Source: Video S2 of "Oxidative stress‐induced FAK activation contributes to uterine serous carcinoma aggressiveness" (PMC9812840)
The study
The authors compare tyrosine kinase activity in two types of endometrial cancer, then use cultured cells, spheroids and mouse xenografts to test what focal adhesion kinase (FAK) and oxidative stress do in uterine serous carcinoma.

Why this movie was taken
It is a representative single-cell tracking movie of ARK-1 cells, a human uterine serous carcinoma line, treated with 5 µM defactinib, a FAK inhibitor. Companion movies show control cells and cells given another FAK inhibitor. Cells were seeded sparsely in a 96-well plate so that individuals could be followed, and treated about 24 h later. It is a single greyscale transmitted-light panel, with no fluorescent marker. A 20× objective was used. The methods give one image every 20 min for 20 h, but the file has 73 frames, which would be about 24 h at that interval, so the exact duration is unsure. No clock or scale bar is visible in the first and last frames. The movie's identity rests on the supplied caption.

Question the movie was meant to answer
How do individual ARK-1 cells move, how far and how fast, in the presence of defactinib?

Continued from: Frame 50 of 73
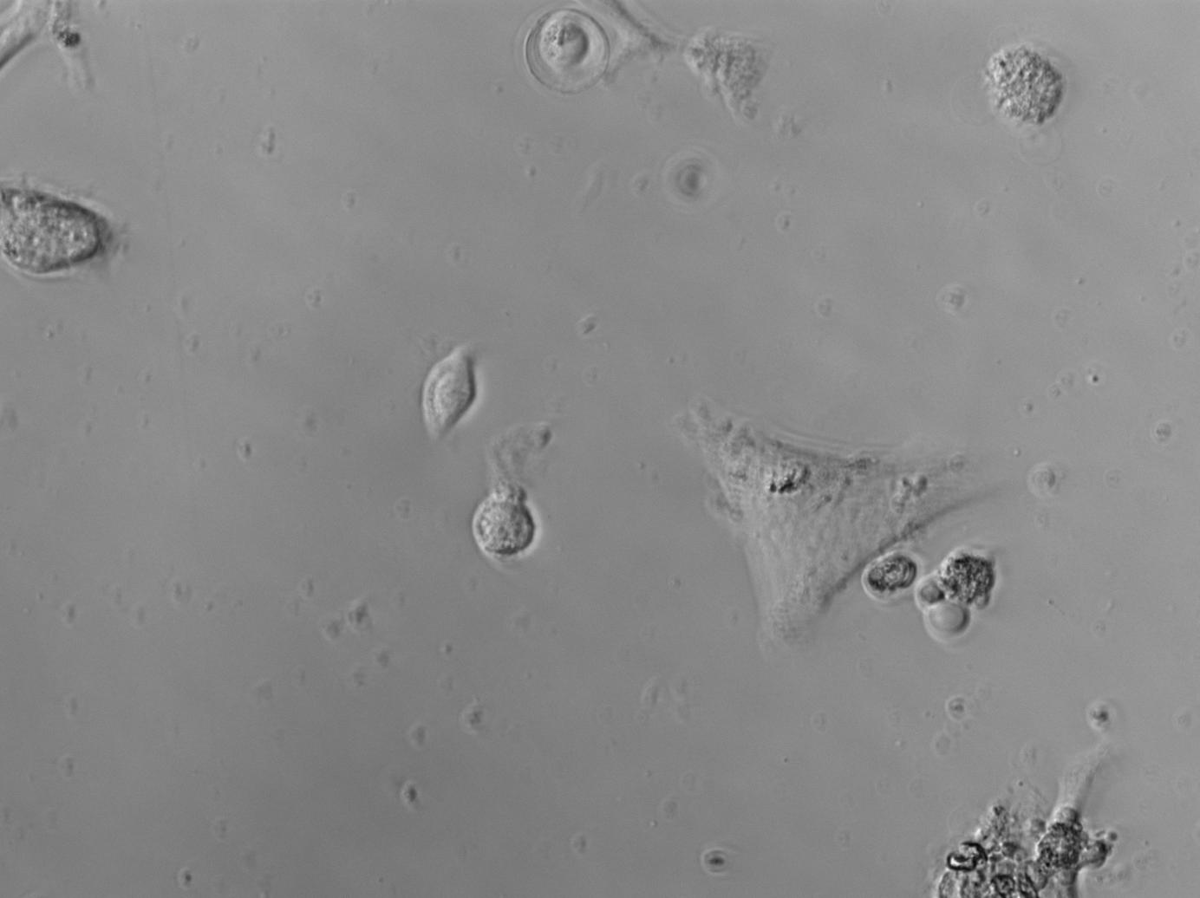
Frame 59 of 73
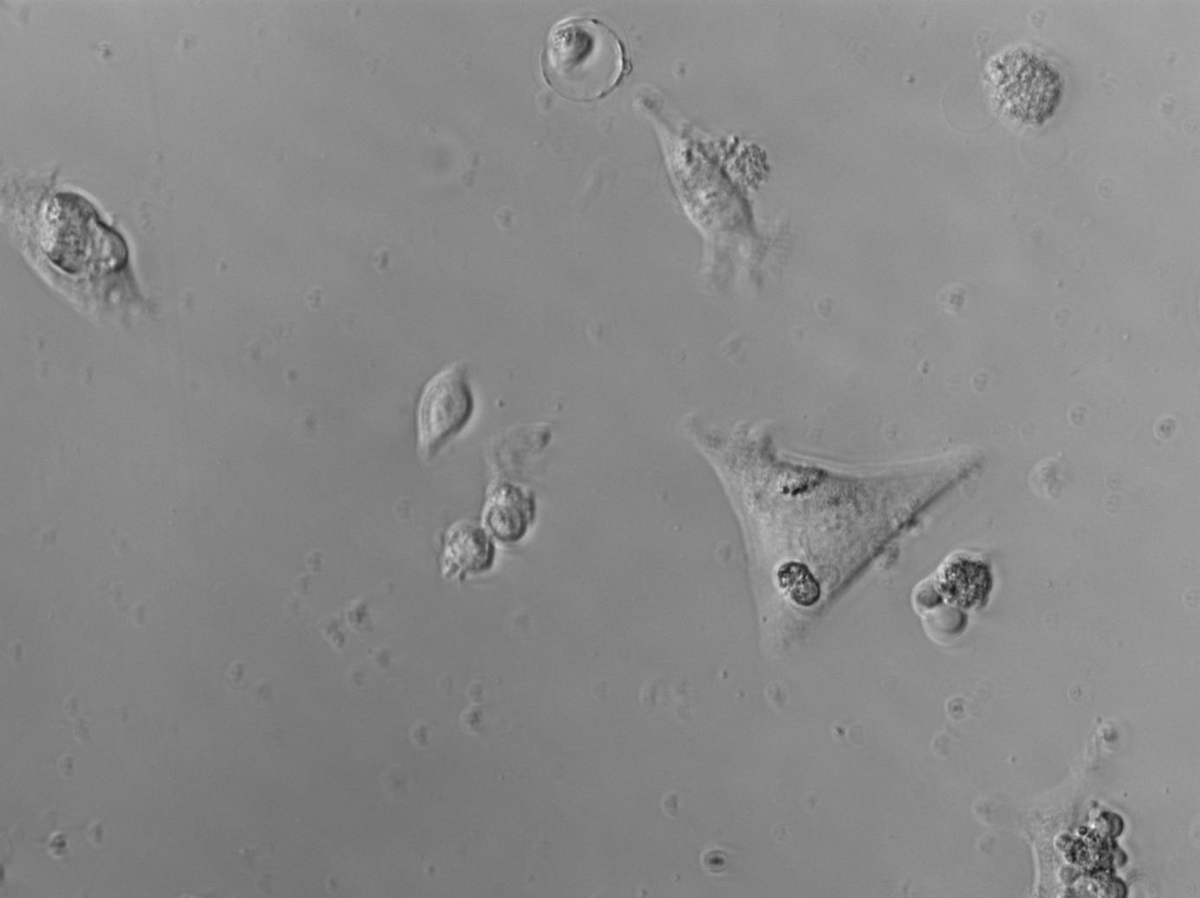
Two cells recover mobility, and one appears to split. The cell at the top edge, stretched out at frame 51, is round by frame 52, shifts inward from frame 55 and respreads by frame 59 with a frayed lamella. It makes the clearest travel of this interval, taking along the old ragged remnant, which leaves its long-held place at frame 52 and rides on the cell's flank. Adhesion release and renewal therefore remain possible in defactinib. The lower central round cell roughens, smooths into a sphere at frame 58 and is two similar rounded bodies at frame 59. Each is smaller than the sphere before it, so splitting fits better than a second cell drifting in. Cytokinesis is the likeliest reading, though chromosomes are invisible, one frame cannot show that it is complete, and apoptotic splitting remains possible.

The trio did not leave, as I had expected: it returns and spreads a broad margin beneath its rounded bodies, so at least one cell is alive. The neighbouring central spindle merely flips its process from one end to the other.

The triangular sheet stays anchored while the small granular cell moves back onto it, leaving the shrivelled cell behind. The top sphere's contents shrink to one side of a clear shell by about frame 51, suggesting ballooning death or a giant vacuole; a second, larger pale shell drifts in at the opposite edge from frame 54.

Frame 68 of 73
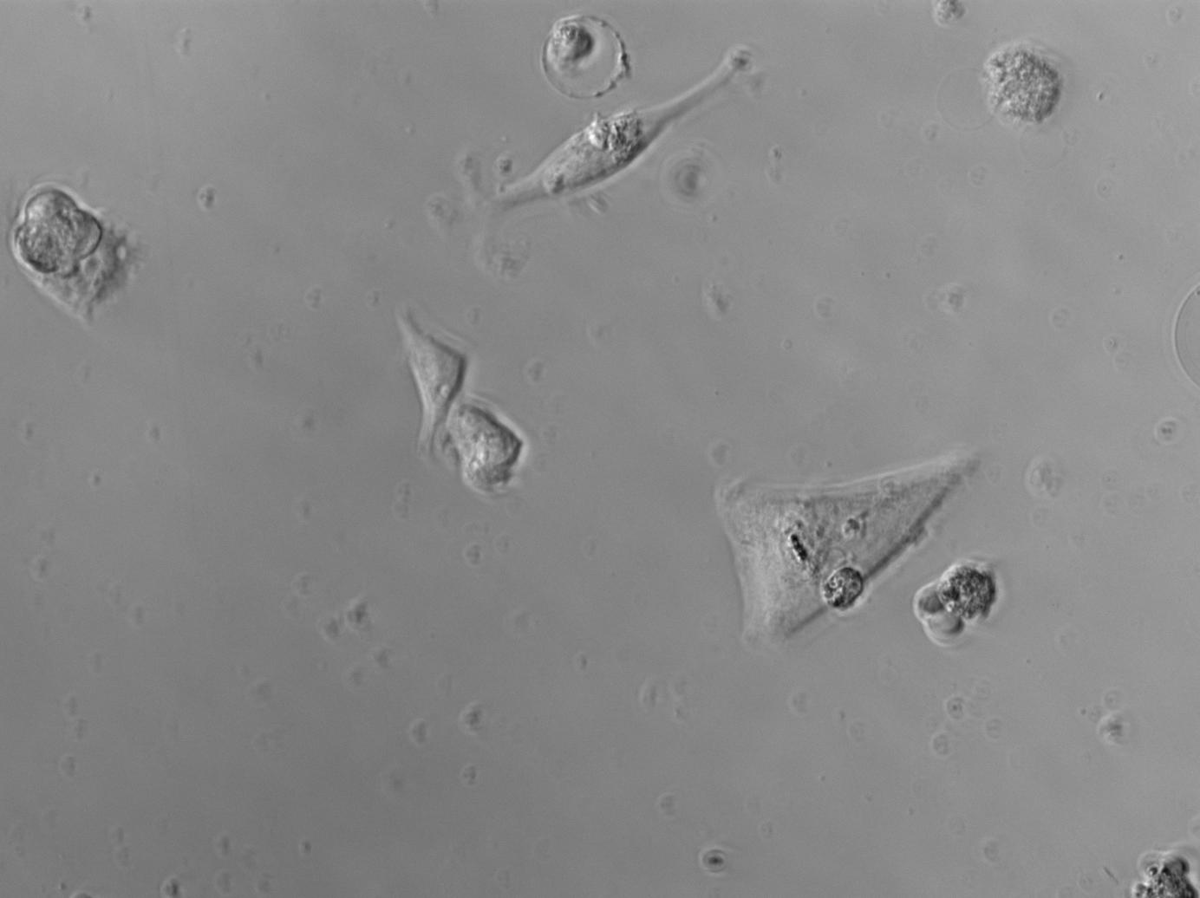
The apparent division does not hold: the two rounded bodies are one blebbing cell again by frame 60, a single frame later. Furrow regression after failed cytokinesis would fit, leaving a probably binucleate cell, though two daughters pressed together or a transient constriction could look alike. I had called cytokinesis the likeliest reading, which now looks premature, and so does apoptotic splitting: the cell lets go of its remnant and moves toward the spindle at frame 61, smooths from frame 65, regains corners and touches the neighbouring spindle by frame 68.

The mobile cell beneath the top sphere rounds up again by frame 60, farther inward, dragging the old remnant on a stalk. It respreads by frame 62, fans out a lamella, then moves back nearly to where it started, holding three arms at frame 67 before losing one to become a bipolar spindle. Its adhesions and protrusions therefore turn over under defactinib, but the reversal makes path length far exceed net displacement.

The triangular sheet draws in one corner at frame 60 and ruffles there to frame 62 while the others largely hold. The dark granules it took in earlier condense into a short bar and move inward, as engulfed or surface cargo on retrograde flow would. The trio pulls in its margin, and the sphere and shrivelled cell stay inert.

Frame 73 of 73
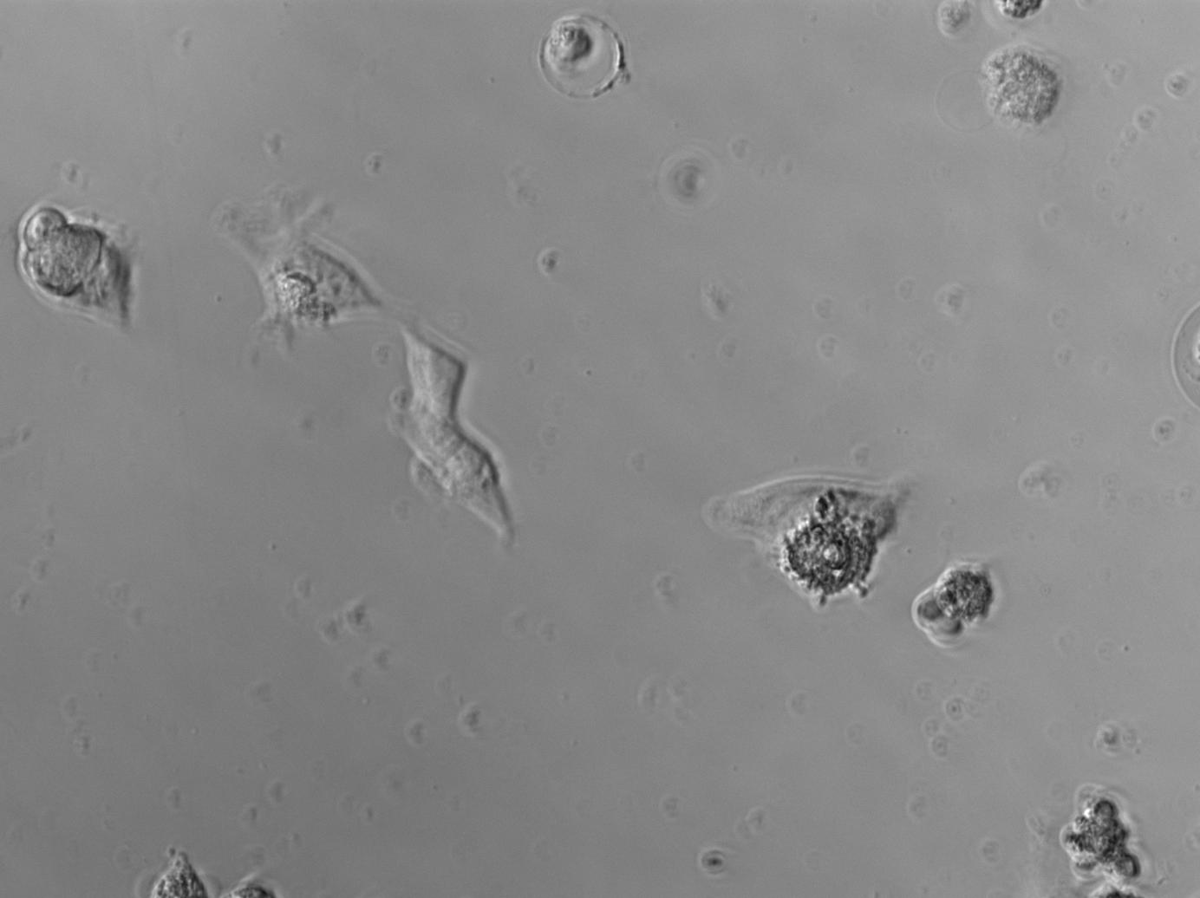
The most directed migration comes from the cell beneath the top sphere. It shortens its spindle at frame 69, sends out three arms by frame 70, then from frame 71 releases the two older ones and follows the newest side, reaching the central spindle through a thin process by frame 73. It covers about a quarter of the field's width in five frames, with the remnant dragged along. This run, after its earlier reversal, shows that protrusion, traction and rear release can still be coordinated in defactinib.

The triangular sheet retracts its long arm over frames 70 and 71 and partly re-extends it at frame 72, then within the next frame much of it has become a dark, blebbing mass with only a thin crescent still spread; the small granular cell can no longer be told apart from the mass. Sudden adhesion loss with cortical contraction, perhaps death, would fit, since the shrivelled cell passed through a similar form. One of two overlapping cells may instead have rounded up, even to divide. The movie ends too soon to test recovery.

The central cell that had blebbed respreads with a pointed tip, now continuous in outline with its neighbour. Motility thus persists but differs sharply between cells; only control tracks can show whether defactinib reduced it.

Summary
ARK-1 cells crawl by extending actin-driven lamellae, gripping through integrin adhesions and releasing their rear under actomyosin tension. FAK is known from other work to promote adhesion turnover; here neither FAK nor adhesions are visible. Times assume 20 min per frame.

From the start the population was mixed: spread, round and apparently dying cells. Over the first 6 h, cells contracted and flipped polarity with little travel; a round body broke up on a broad cell, which kept the pieces, and another cell shrivelled and did not recover. A flat patch of at least two cells contracted at the field's edge, then moved off. At about 7 h (frames 21 to 23) two touching cells collapsed in turn into dark, blistered bodies. By about 9 h (frame 27) a spindle and an oval cell had become a triangular sheet, which repeatedly extended and retracted corners while staying nearly in place. From about 17 h (frame 51), a cell entering at the top edge rounded, respread, reversed, then migrated to the central spindle by 24 h (frame 73). At the end much of the sheet became a dark, blebbing mass. Some cells thus kept the full crawling cycle; many remodelled without advancing.

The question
The movie answers this partly. Most spread cells protruded and retracted without sustained direction: the central spindle stayed within about a body length through frame 67, and the sheet's centre shifted by no more than about 4% of the field's width from frames 24 to 72. The clearest migrant ended about one-third of the field's width away, roughly two of its own lengths, between frames 59 and 73 (about 4.7 h), along a path more than twice as long. The edge patch also travelled, around frames 18–32, before largely leaving view. Towing of the shrivelled cell (after frame 39) and drifting of the round trio should not be counted as crawling. Without a scale bar or certain interval, absolute speeds are unavailable. In the companion control movie, cells vacate their ground faster: over three frames (about 1 h) about 65% of the cell-covered area stays covered, against about 75% here (apparently dead bodies excluded) and about 75% with the other FAK inhibitor. That agrees with slower movement under FAK inhibition, but rests on one field each, with a more crowded control and some stage shift late in it, so it is not proof.

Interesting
1. Round cells form large clear compartments. The trio lost most of theirs by frame 18. The top cell filled, emptied abruptly between frames 23 and 24 with a diameter loss of about 15%, refilled by frame 29, and ended as a clear shell with contents at one side. Reversible filling argues against simple ballooning death at first; macropinocytic vacuolation or giant blebbing followed by death is possible. The form is clear, the mechanism uncertain. Dextran uptake, a membrane dye, a viability dye and vehicle controls would separate these.

2. A central round cell appeared as two bodies at frame 59 only, one by frame 60, later respreading. Failed cytokinesis could produce polyploid cells. My confidence is low: in the control movie a rounded cell also shows as two bodies for a frame and then as one respread outline, so overlap of daughters could look alike and no drug effect follows. Labelled histone and membrane imaging would show whether mitosis occurred and one cell kept two nuclei.

3. The broad cell kept dark pieces of a broken-up body from frame 6, and a compartment holding them bulged out as a nested sphere by frames 32 to 38. Engulfment of a dying neighbour followed by a cell-in-cell structure is plausible; entosis, known in carcinomas to leave an inner cell in a large vacuole with a crescent-shaped outer nucleus (PMC7563411), is another route. I am moderately unsure. Mixing cells carrying two different fluorescent proteins, plus a caspase reporter and a lysosome dye, would test this, and whether the triangular sheet was fused or two overlapping cells.

